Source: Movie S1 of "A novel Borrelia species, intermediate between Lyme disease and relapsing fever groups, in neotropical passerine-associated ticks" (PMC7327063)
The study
The authors collect ticks from wild passerine birds in rainforest, screen them for Borrelia DNA, try to grow the bacteria from live ticks, and sequence the genome of a cultured isolate to compare it with other Borrelia.

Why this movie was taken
It is part of the basic description of the cultured isolate, called A-FGy1. It was obtained from a freshly molted Amblyomma longirostre tick, which had been taken from a bird as an engorged larva. The tick was surface-sterilized, cut up and cultured at 34 °C in modified BSK-II medium (with rabbit serum, gelatin and rifampicin) without oxygen for several weeks. The movie shows a single microscope view of the culture. Cultures were checked by dark-field microscopy, in which objects look bright on a dark background; this movie is probably dark-field too, but its caption does not say so. No stain or fluorescent marker is mentioned. The frames carry no labels, clock or scale bar, and the frame interval is not given. The paper does not identify the round objects or the large curved boundary in view.

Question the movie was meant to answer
What do the bacteria in this culture look like, and do they move, and if so how?

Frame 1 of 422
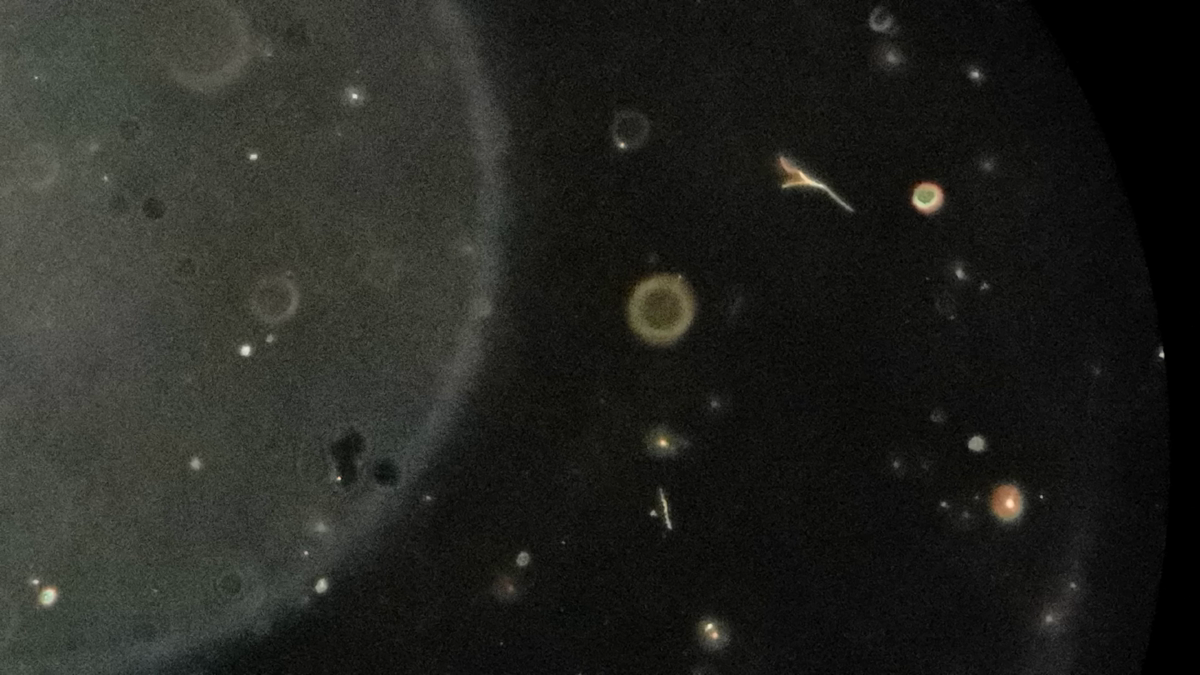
The culture holds *Borrelia* isolate A-FGy1, a spirochete grown from a crushed *Amblyomma* tick, and the question is whether and how its cells move. In well-studied *Borrelia*, each cell is a long, thin protoplasmic cylinder inside an outer membrane. Flagella anchored near both poles lie in the periplasm between them and wrap around the cylinder, giving the cell its wavy shape. Motors turning these flagella, powered by the ion gradient across the inner membrane, send waves along the body, so the cell swims without external flagella; coordination between the two ends sets runs, reversals and flexing.

The best candidate here is a single slender cell whose finely undulating outline, best seen in the close-up, fits a spirochete with its waves in place. A larger forked filament has a straight, thin arm and a broader, film-like end, so it is more likely debris or a fibre than a branching bacterium, though tangled cells are possible. The rings and granules are unidentified; they could be tick cells, lipid droplets or medium particles, and shape alone cannot make them spirochete round bodies. The large curved boundary may be a bubble or droplet. One frame shows form, not motility: swimming would require bending or travel independent of neighbouring particles, which drift and Brownian motion also move.

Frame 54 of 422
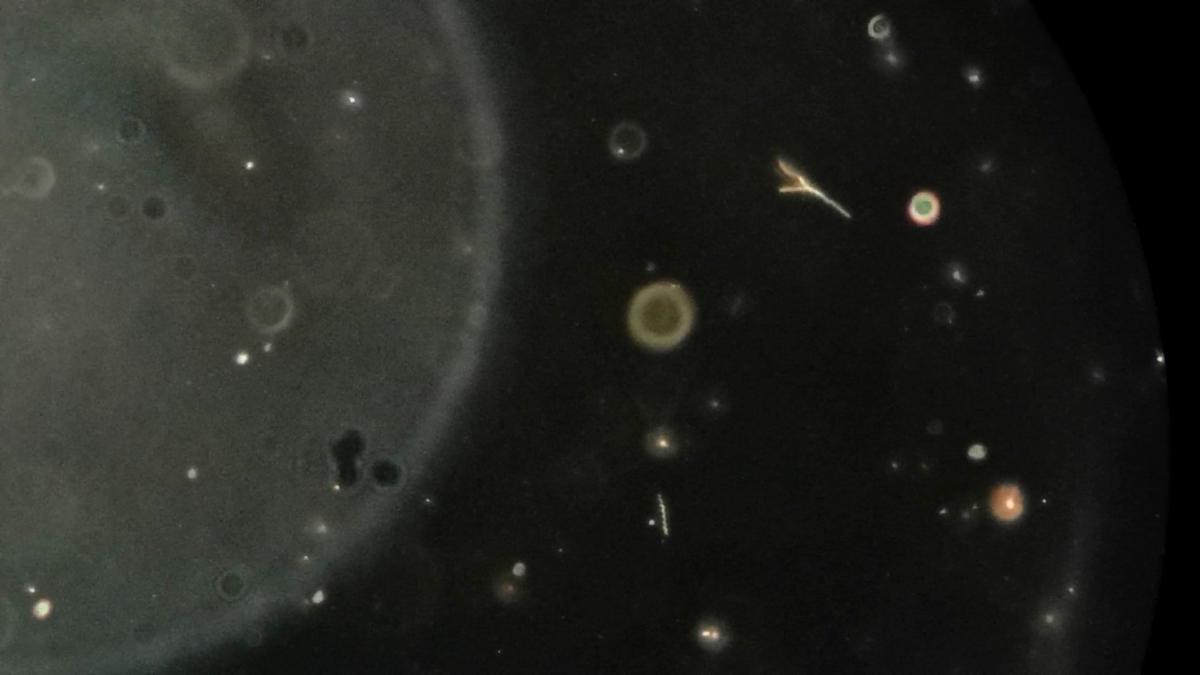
The slender, wavy cell makes no clear headway of its own over this interval. It is carried about an eighth of its length, in the same direction as the speck beside it, the large ring and the forked filament, so slow flow carries it. Its path lies well off its long axis, whereas a swimming spirochete should advance along it. Haloed granules stay put and are probably stuck to the glass.

The cell's fine, regular undulations are clearer now, which strengthens the spirochete reading, although the first frame was noisier. In *Borrelia burgdorferi*, mutants lacking periplasmic flagella are rod-shaped and nonmotile [PMC6248999]. A wavy outline therefore suggests that flagella are present. The crests keep their places along the body through the successive frames, so no travelling wave is seen; this fits motors that are idle or too weak to drive one, though the crests are near the limit of resolution.

The forked filament keeps its shape while drifting, supporting debris. The blurred shape that comes and goes inside the curved boundary lies out of focus and is not evidence of bacterial swimming.

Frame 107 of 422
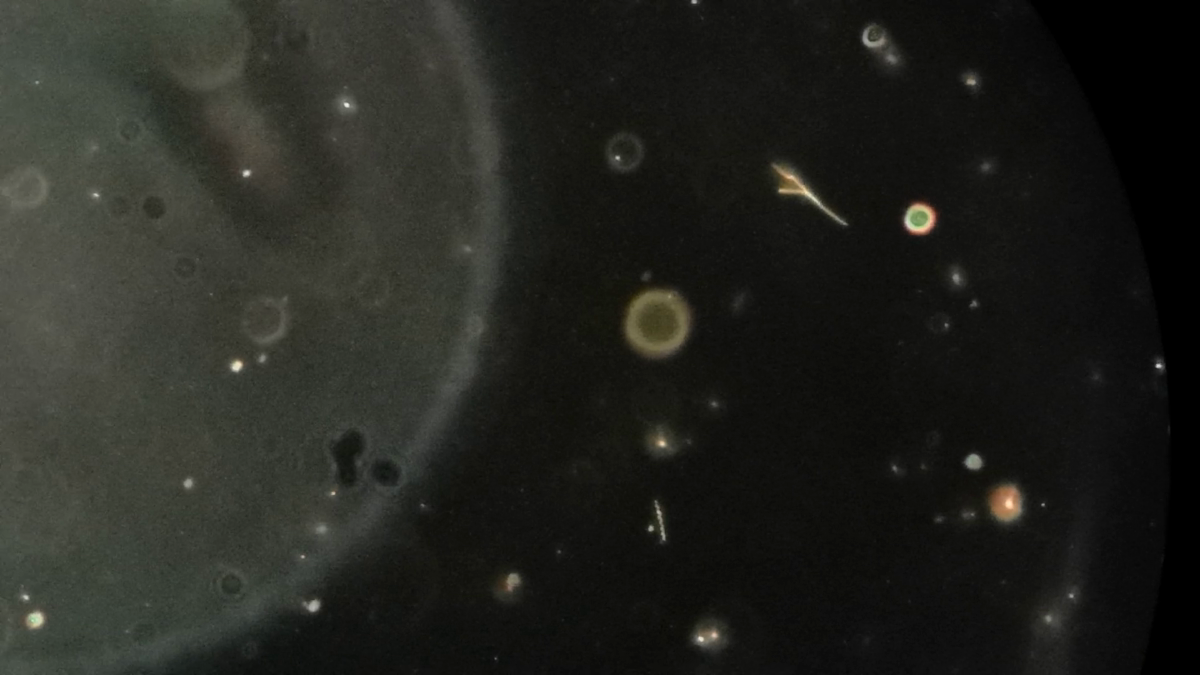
The wavy cell still makes no headway of its own. It drifts about a sixth of its length, by about the same amount and in the same direction as the large ring and the forked filament, while haloed granules stay still. This is slow flow past objects stuck to the glass. The cell's path again lies obliquely to its long axis, as expected of a passenger.

The cell keeps its length and nearly straight axis, turning only a few degrees, and its crests hold their places along the body. In spirochetes the motors at the two ends must turn in opposite directions to drive swimming, and turning the same way twists the cell without progress [PMC7225975]. Neither a run, obvious flexing nor a travelling wave appears here. Motors may be idle, perhaps from cooling or air exposure during mounting, or the cell may be dying; these are guesses.

A faint, out-of-focus short rod between the large ring and the bright compact ring does behave differently: it edges about a tenth of the wavy cell's length against the drift. It could be a second spirochete moving actively, or a particle in a counterflow at another depth.

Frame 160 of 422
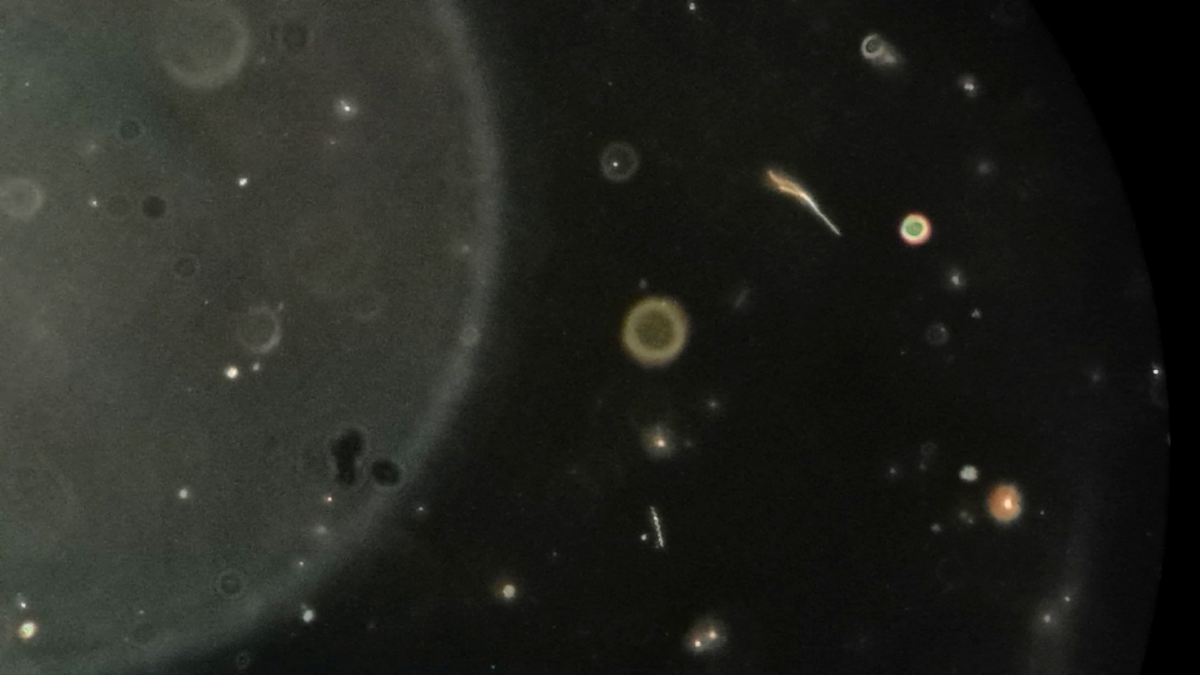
The wavy cell still shows no swimming. It keeps its length and nearly straight axis, tilts only a few degrees, and drifts slowly the same way as the rings and the forked filament, while haloed granules stay fixed. The speck beside it separates only slightly, which small differences in flow or Brownian motion could explain. The crests remain at the same places along the body, so the cell keeps its waves as a fixed shape and no travelling wave that could give thrust is seen.

The faint rod again goes the other way, edging against the drift while haloed granules and the glass stay still, so movement of the preparation cannot explain it. Active movement or a counterflow at its depth could.

The forked filament also changes: its short prong swings towards the main stem, so the two prongs gradually close into one thicker end, while its straight arm stays much the same. The simplest guess is a flat flake or fibre rolling about its long axis in the sheared flow, so that one prong comes to lie over the other. Flexing of tangled cells remains possible, but no spirochete-like waves are visible along it.

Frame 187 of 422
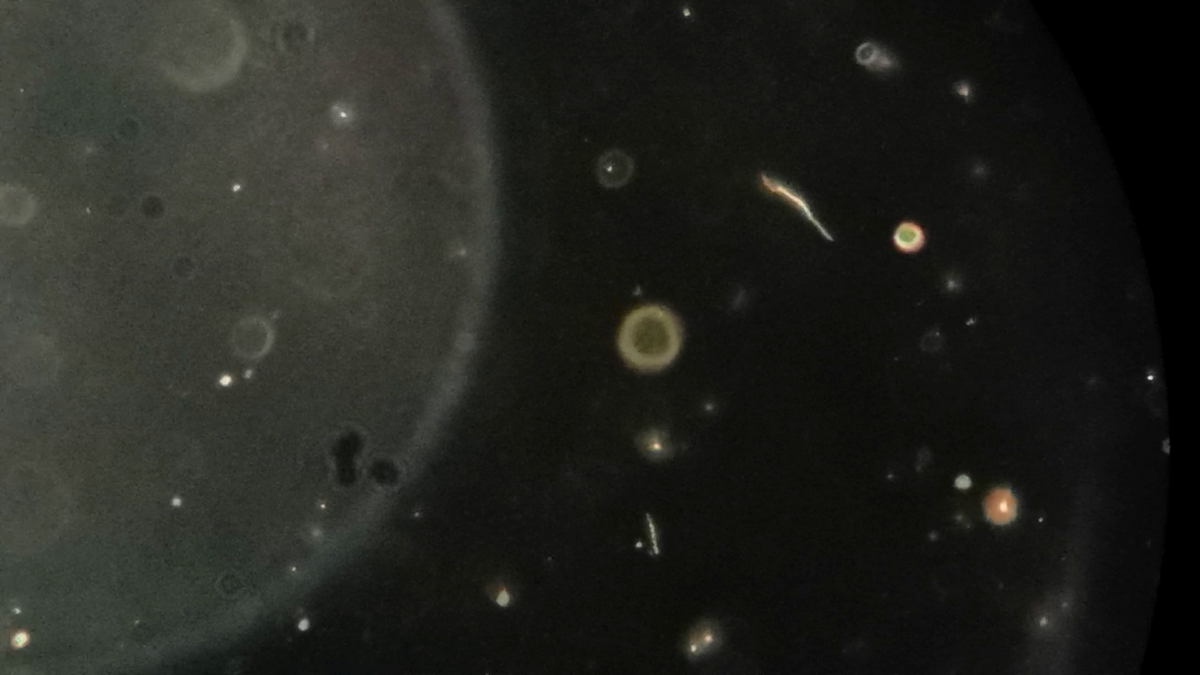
The wavy cell still shows no propulsion of its own. It keeps its length, near-straight axis and fine undulations, and moves with the large ring, the neighbouring speck and the forked filament. This shared shift is small at first and larger near the end. A spirochete starting a run should pull away along its axis, and this cell does not; its crests also stay in place along the body.

Two motions add up here. For most of the interval the haloed granules remain fixed while the cell drifts past them, as before. In the last frames the granules, the curved boundary and the drifting particles begin to shift together, while dark spots stay put. The granules are therefore probably stuck to the glass, the dark spots are probably dust in the optics, and the late shift is the stage or whole preparation moving.

Measured against the stuck granules, the faint rod continues against the flow, which keeps it a candidate for active movement without proving it.

The formerly forked filament narrows further into a slender, kinked rod, which supports a flake or fibre rolling edge-on, though flexing cannot be excluded.

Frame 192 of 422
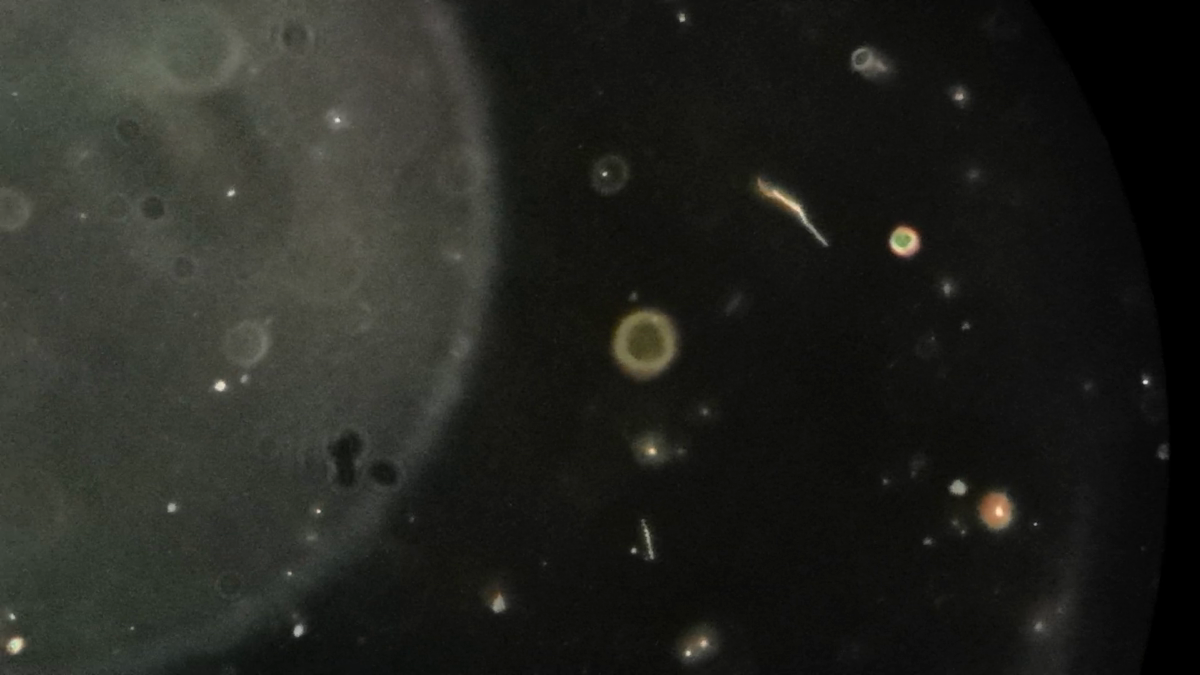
The wavy cell still produces no thrust of its own across these consecutive frames. It shifts by nearly the same small distance and in the same direction as its neighbouring speck, the rings, the kinked filament and the particles inside the curved boundary. The granules stuck to the glass take the same step while the dark spots stay fixed, so the stage or whole preparation is moving and local flow adds very little. The cell keeps its tilt, length and beaded, undulating outline, with no visible bend or reversal. Its crests are carried along with the body and do not slide along it, so no propulsive wave is seen, although the frame interval is unknown and the finest changes lie near the limit of resolution.

The curved boundary shifts too, roughly with the stuck granules. It therefore belongs to the preparation, perhaps as the blurred edge of a bubble or droplet. The diffuse brightness changing inside it says nothing about bacterial motility.

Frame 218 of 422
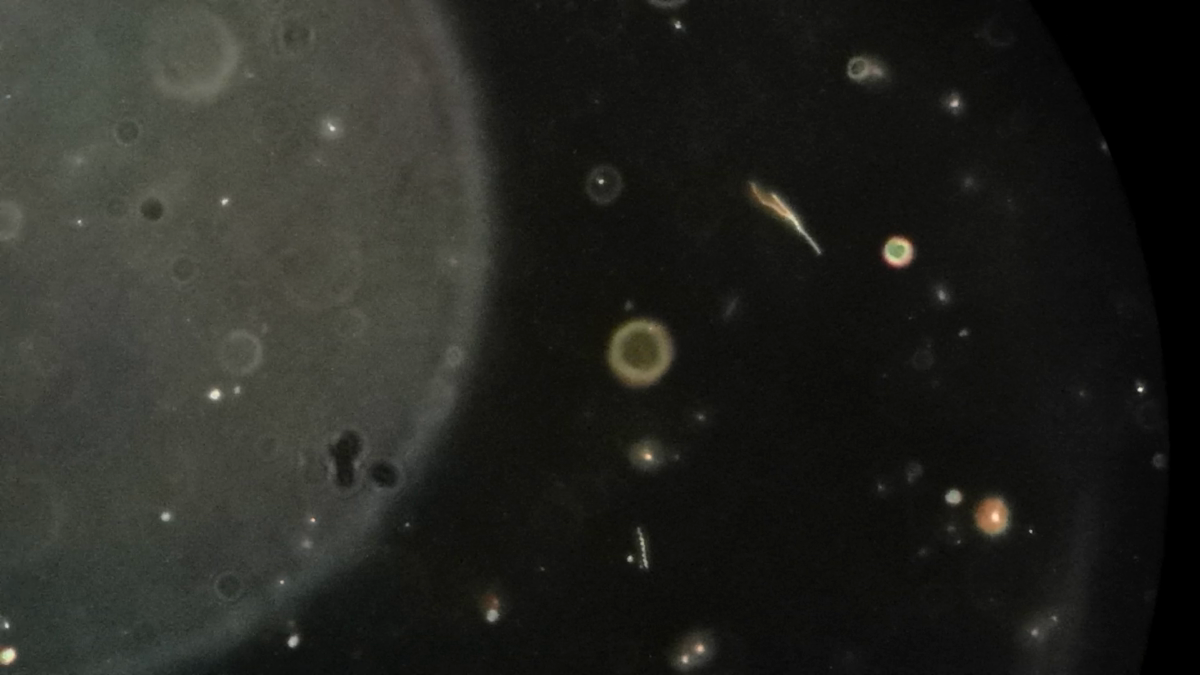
The wavy cell still generates no visible thrust. At first it is displaced together with the granules stuck to the glass, so the preparation is moving. Those granules then come to rest, and the cell continues its slow drift past them with the large ring and the neighbouring speck. Both parts are carried motion. Its near-straight axis and length hardly change and its tilt alters by only a few degrees, which argues against obvious flexing as well as running. Its undulations look slightly coarser and sharper at the end, but the crests keep their places along the body, so a small change in focus is the better explanation.

The kinked filament gradually reopens into two prongs while its thin arm keeps its direction. The short prong now comes out on the other side of the stem from the side where it folded in. Passing across the stem fits continued rolling in one direction about the long axis, as sheared flow would produce, better than rocking back. Tangled cells parting remain possible, but neither prong shows spirochete-like waves. Particles also drift at unequal speeds, so the fluid allows passive movement without bacterial swimming.

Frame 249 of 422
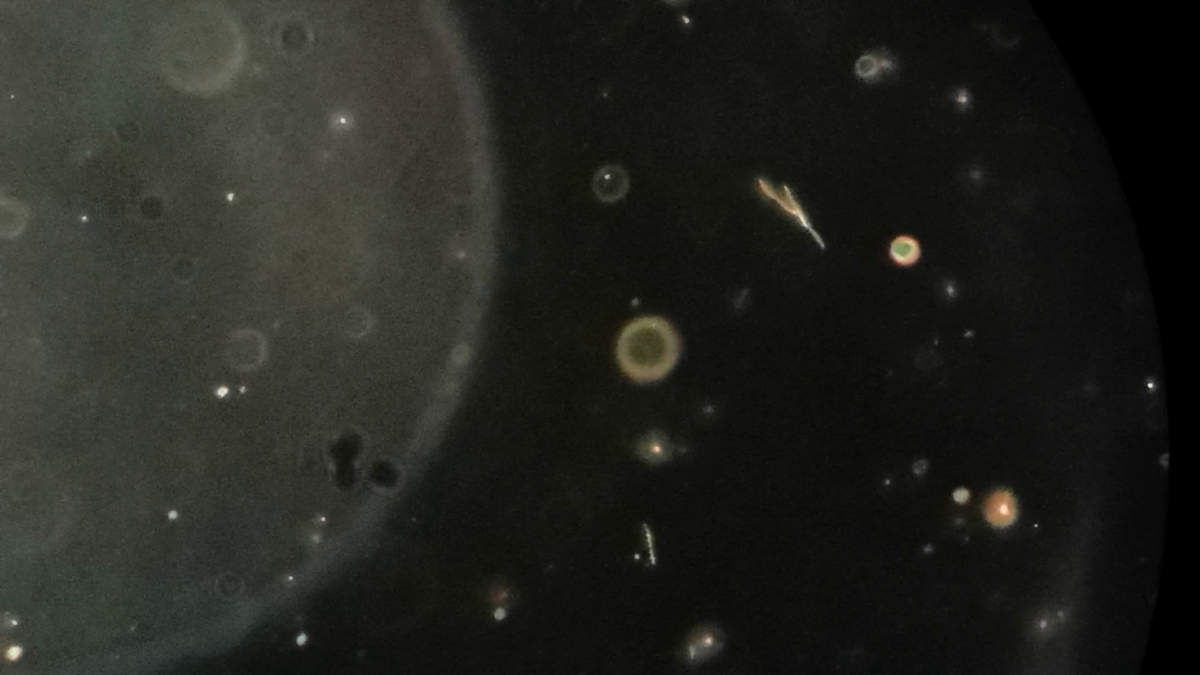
The wavy cell still makes no propulsive movement, and this interval separates its two carried motions. For most of it the granules stuck to the glass are at rest, yet the cell keeps drifting slowly past them in company with the large ring and the neighbouring speck. It is therefore afloat in moving fluid, which argues against a cell held on the glass. Near the end the stuck granules, the cell and its neighbours all shift together, roughly opposite to the flow, while the dark spots stay put; movement of the stage or preparation is the simplest cause.

The cell also keeps its length, near-straight axis and crest positions, with no run, reversal or obvious flexing. Its motors could be idle or the cell dead. A long cell turns slowly by Brownian motion, so its nearly steady tilt cannot decide between these.

The forked filament spreads its prongs further on this new side of the stem as its thin arm holds its direction, which still fits a fork rolling face-on; neither prong carries spirochete-like waves.

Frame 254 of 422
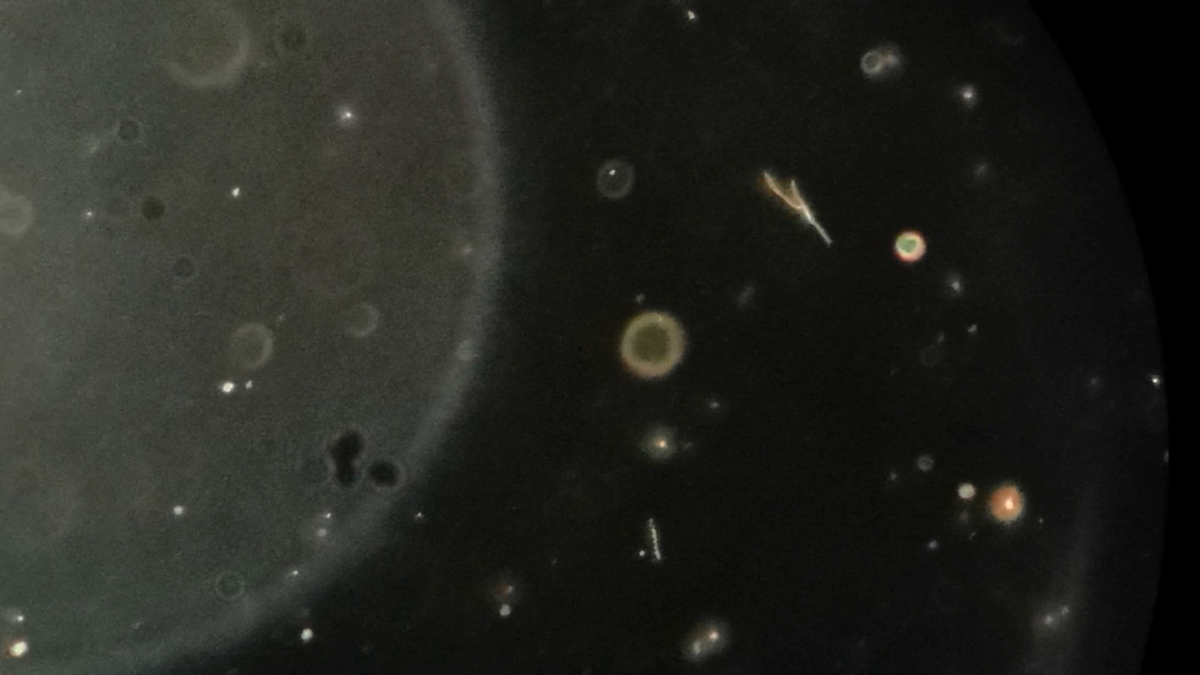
The wavy cell still produces no thrust of its own. Across these consecutive frames it is carried a few of its own widths along with the speck beside it, the large ring, the forked filament and the granules inside the curved boundary, all by nearly the same distance. Granules stuck to the glass and the curved boundary take the same step while the dark spots stay put, so the stage or whole preparation is gliding, opposite to the slow drift of the fluid.

The cell keeps its length, tilt and undulating axis, with no run, reversal or flexing. Its beads look slightly less distinct at the end, but they stay at the same places along the body, so a focus change or noise is more likely than a travelling wave. The periplasmic flagella are therefore probably still shaping the cell, while nothing shows that they rotate. The forked filament holds its open form, with no sign of active bending.

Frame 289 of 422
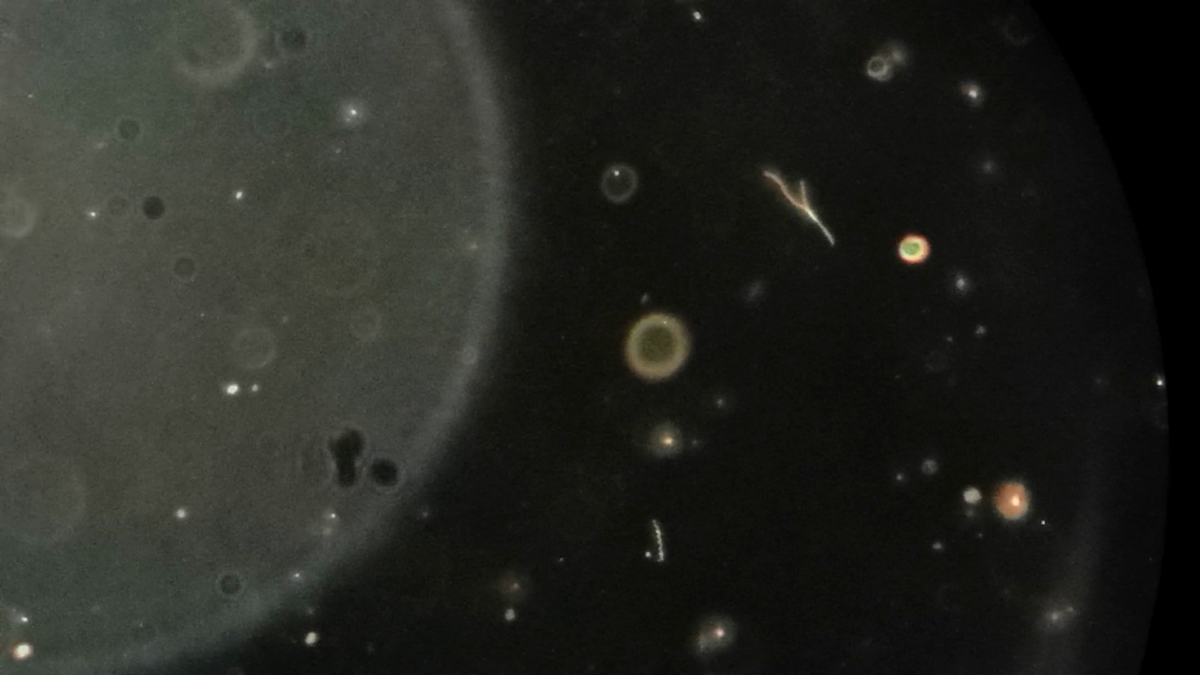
The wavy cell still generates no thrust. The preparation first moves a little further and then comes to rest, after which the cell drifts slowly past the granules stuck to the glass, in the same direction as before and together with the large ring and the neighbouring speck. It keeps its length and nearly straight axis, and its close undulations stay at the same places along the body, so the wavy shape is intact but no wave travels along it.

The faint rod again advances slightly against the flow when measured from the stuck granules, lying roughly along its own direction of travel. That is what a slowly moving spirochete would do, but a particle in a counterflow at another depth could look the same.

The forked filament changes more. Its short prong swings gradually through the side opposite to where it began, while the longer prong and thin arm form one gently sinuous line. Its bends are much broader than the small cell's and move only with the slow turning, so a curled fibre rolling about its long axis explains it more simply than a loosely bound pair of spirochetes. Active flexing is possible but unproven.

